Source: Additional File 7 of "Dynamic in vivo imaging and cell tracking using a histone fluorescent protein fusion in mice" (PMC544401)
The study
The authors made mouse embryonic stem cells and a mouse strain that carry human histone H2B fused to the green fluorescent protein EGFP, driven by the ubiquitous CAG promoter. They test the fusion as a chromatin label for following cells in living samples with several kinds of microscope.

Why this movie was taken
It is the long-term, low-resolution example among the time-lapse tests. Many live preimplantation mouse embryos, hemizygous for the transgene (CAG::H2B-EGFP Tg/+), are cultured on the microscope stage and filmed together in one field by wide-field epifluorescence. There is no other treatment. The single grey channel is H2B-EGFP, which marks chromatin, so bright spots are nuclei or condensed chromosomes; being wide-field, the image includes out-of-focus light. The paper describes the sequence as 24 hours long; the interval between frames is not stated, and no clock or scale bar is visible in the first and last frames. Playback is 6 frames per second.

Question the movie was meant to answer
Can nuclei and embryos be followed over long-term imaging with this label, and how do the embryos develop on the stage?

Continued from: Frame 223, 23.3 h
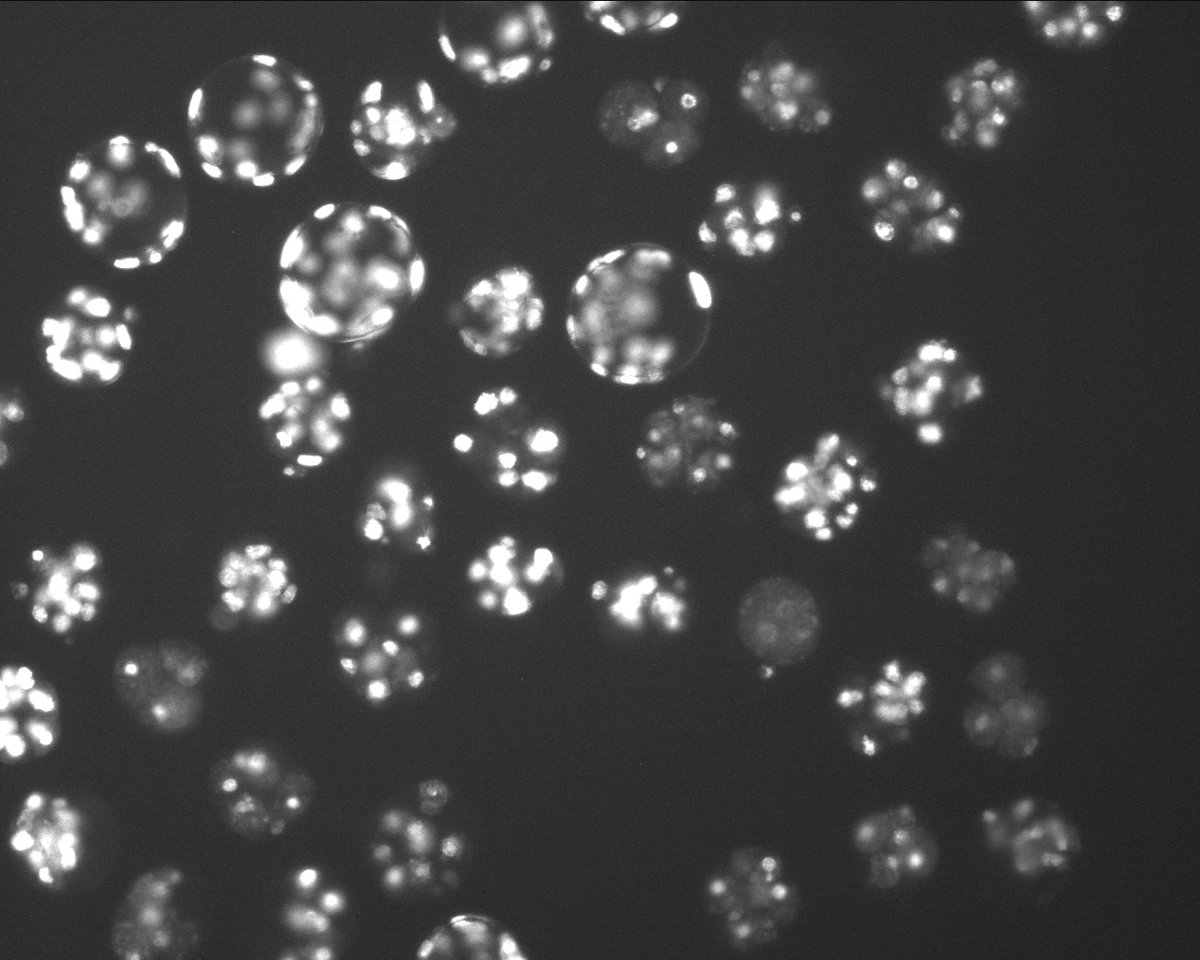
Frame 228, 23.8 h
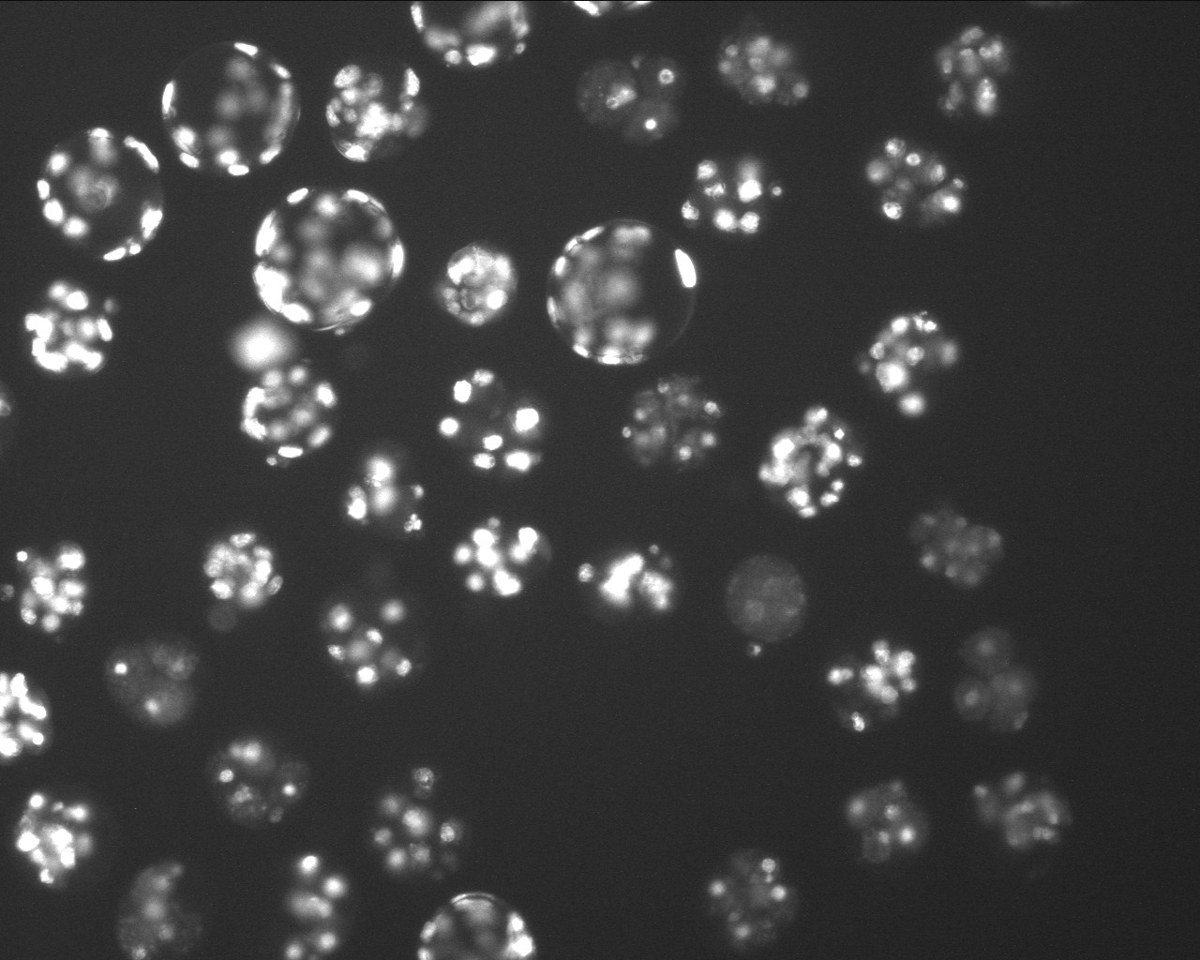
Fluid pumping is refilling embryos that leaked earlier. The blastocyst below the saturated mass widens by about 5% and its nuclei spread around a dimmer centre, so its wall has probably resealed within an hour of its second collapse. Both large blastocysts widen by a few percent at most. Right of centre, the young blastocyst regains a dim interior lined by nuclei, so its repeated leaks were reversible.

The small embryo between the large blastocysts instead tightens, losing roughly 8% of its width, mostly after 23.5 h. Its dim gap, bordered by rim nuclei until then, closes up, so it has probably lost fluid from a small cavity, though cells pulling together or rotation could contribute. A ring-like chromatin figure appears by 23.7 h, suggesting prometaphase, although a dying nucleus could look similar.

The diffuse embryo is unchanged. After nearly 24 h, cavitated, still-packed and probably arrested embryos coexist, but nuclei remain distinguishable in most.

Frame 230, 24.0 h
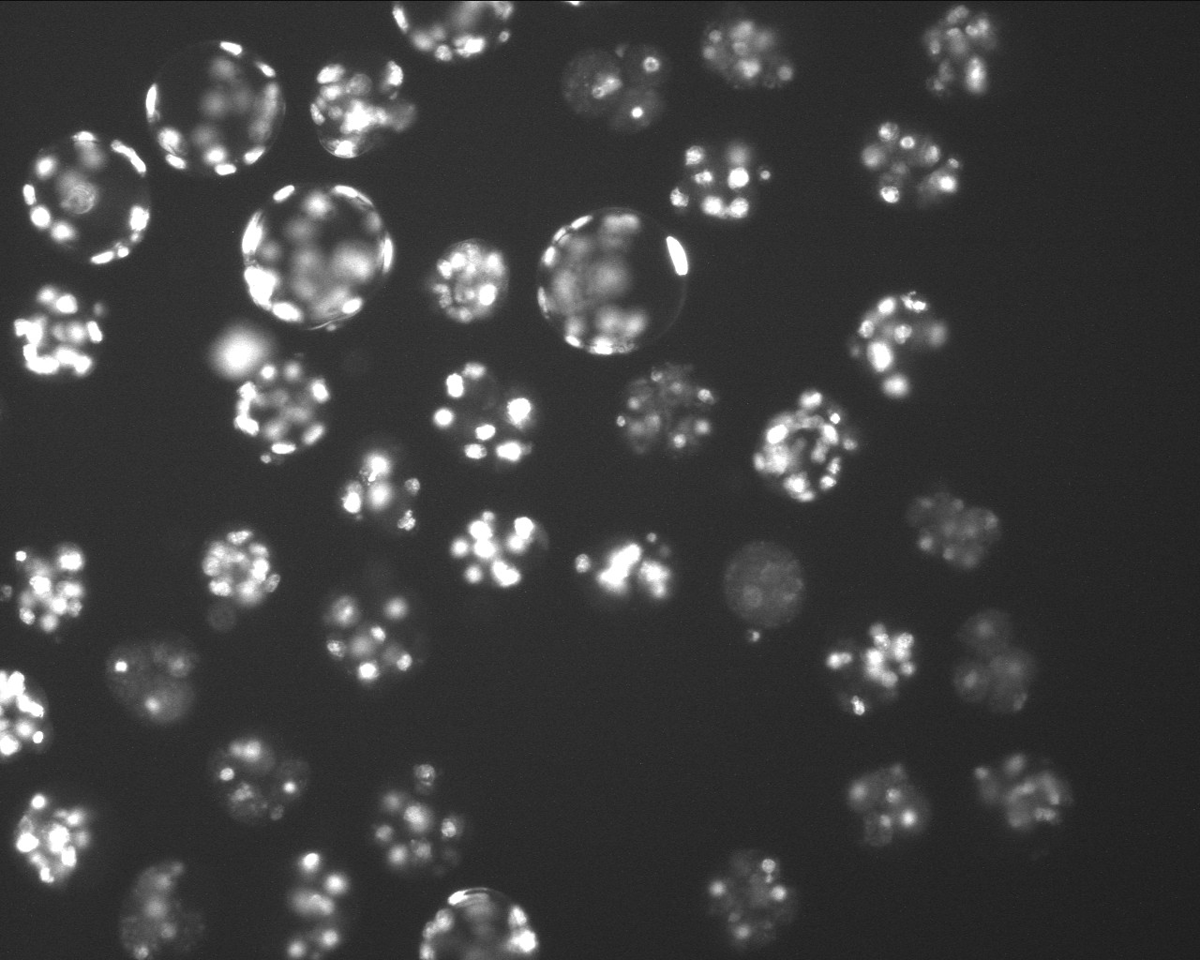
The expanded blastocysts are keeping their fluid over this last short interval. Both large ones hold their width to within a few percent, with flattened wall nuclei still stretched around their cavities, so pumping and leakage are nearly balanced. The embryo below the saturated mass keeps its recovered rim, and the young blastocyst right of centre retains its reopened interior. The lower far-left embryo stays crowded after its collapse.

In the small embryo between the large blastocysts, the ring-like figure becomes irregular and less distinct without separated sister chromosome sets, so mitosis there remains unconfirmed. A speckled body is again distinct inside the upper far-left blastocyst; its apparent loss at 23.3 h may have been a focus change rather than division.

The diffuse embryo is unchanged. The label therefore supported following the embryos through cleavage, cavitation and collapse, although overlap limited tracking of individual nuclei. Why many embryos failed to cavitate, whether through light, culture or inherent delay, cannot be decided without controls.

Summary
Preimplantation mouse embryos partition a nearly fixed volume into more, smaller cells, then build an epithelium around fluid. H2B-EGFP shows this through nuclear number, chromatin condensation and nuclear position. At 0 h most embryos were near the 8-cell stage. Asynchronous divisions took faster ones toward 16 cells by about 4 h, with slower embryos following. From about 8 h the brightest embryo opened a blastocoel, passing through a cluster of mitoses at 9.4–10.4 h as it did so, and its neighbour followed from about 10.7 h. Others cavitated by 16–21 h, their outer, probably trophectoderm, nuclei flattening around the cavity. In other work, ion pumping and tight junctions drive this filling. Wall cells kept dividing, with sister chromosome sets parting at about 15.4 and 20.4 h.

From 16.3 h blastocysts collapsed separately, within minutes to about half an hour, and several refilled over hours, so fluid retention was reversible. By 24 h expanded, recently collapsed and still-packed embryos coexisted. Several slow embryos held condensed chromatin for hours, and one diffuse embryo never showed clear development. Inner cell mass was not securely identified.

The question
The movie answers this partly. Embryos could be followed from cleavage (0 h) through first cavitation (10.1 h), expansion (16.1 h) and collapse or refilling (21.0 and 24.0 h), although drift carried some out of view. Individual nuclei could be followed through short episodes, such as condensation, anaphase and daughter-nucleus formation, but overlap, rotation and out-of-focus light prevent complete lineages, especially in blastocysts. Development on the stage was possible, because several embryos cavitated under illumination, but it was uneven. Without unlabelled, unilluminated or incubator controls, the movie cannot show whether label, light or culture slowed the others. Times assume a 24-hour total.

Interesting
1. Blastocysts collapsed and refilled independently. This could reflect local junction failure or wall contraction. Collapse is clear, but its cause is not: condensed wall chromatin accompanied some collapses (16.5, 18.6 and 21.5 h), others had none that was clear (19.6 and 20.4 h), and two wall divisions (15.4 and 20.4 h) left the cavity intact. Filming membrane and junction reporters with H2B, and inhibiting myosin, would test this.

2. Prolonged chromatin condensation was common in lagging embryos. In one, a bulging cell stayed condensed from about 15 h to 20 h and a neighbouring blastomere from about 13.5 h to 19 h; each then showed one larger mass as its cytoplasmic haze faded. They may have left mitosis without dividing, although death or overlapping daughters remain possible. Compact bodies in several other slow embryos persisted for hours and could be arrested or pyknotic. My confidence is moderate for the delay and low for its outcome. Confocal imaging with tubulin and membrane markers, at lower light doses, then counting chromosomes, would distinguish these.

3. Several embryos that were bright at the start, including the first two clear blastocysts, cavitated early, although another bright one did so only near 20 h. Brightness may reflect developmental stage, smaller nuclei or transgene expression rather than aid development. The association is tentative. Unsaturated three-dimensional intensity measurements in age-matched embryos, with maternal and paternal transmission compared, would test it.

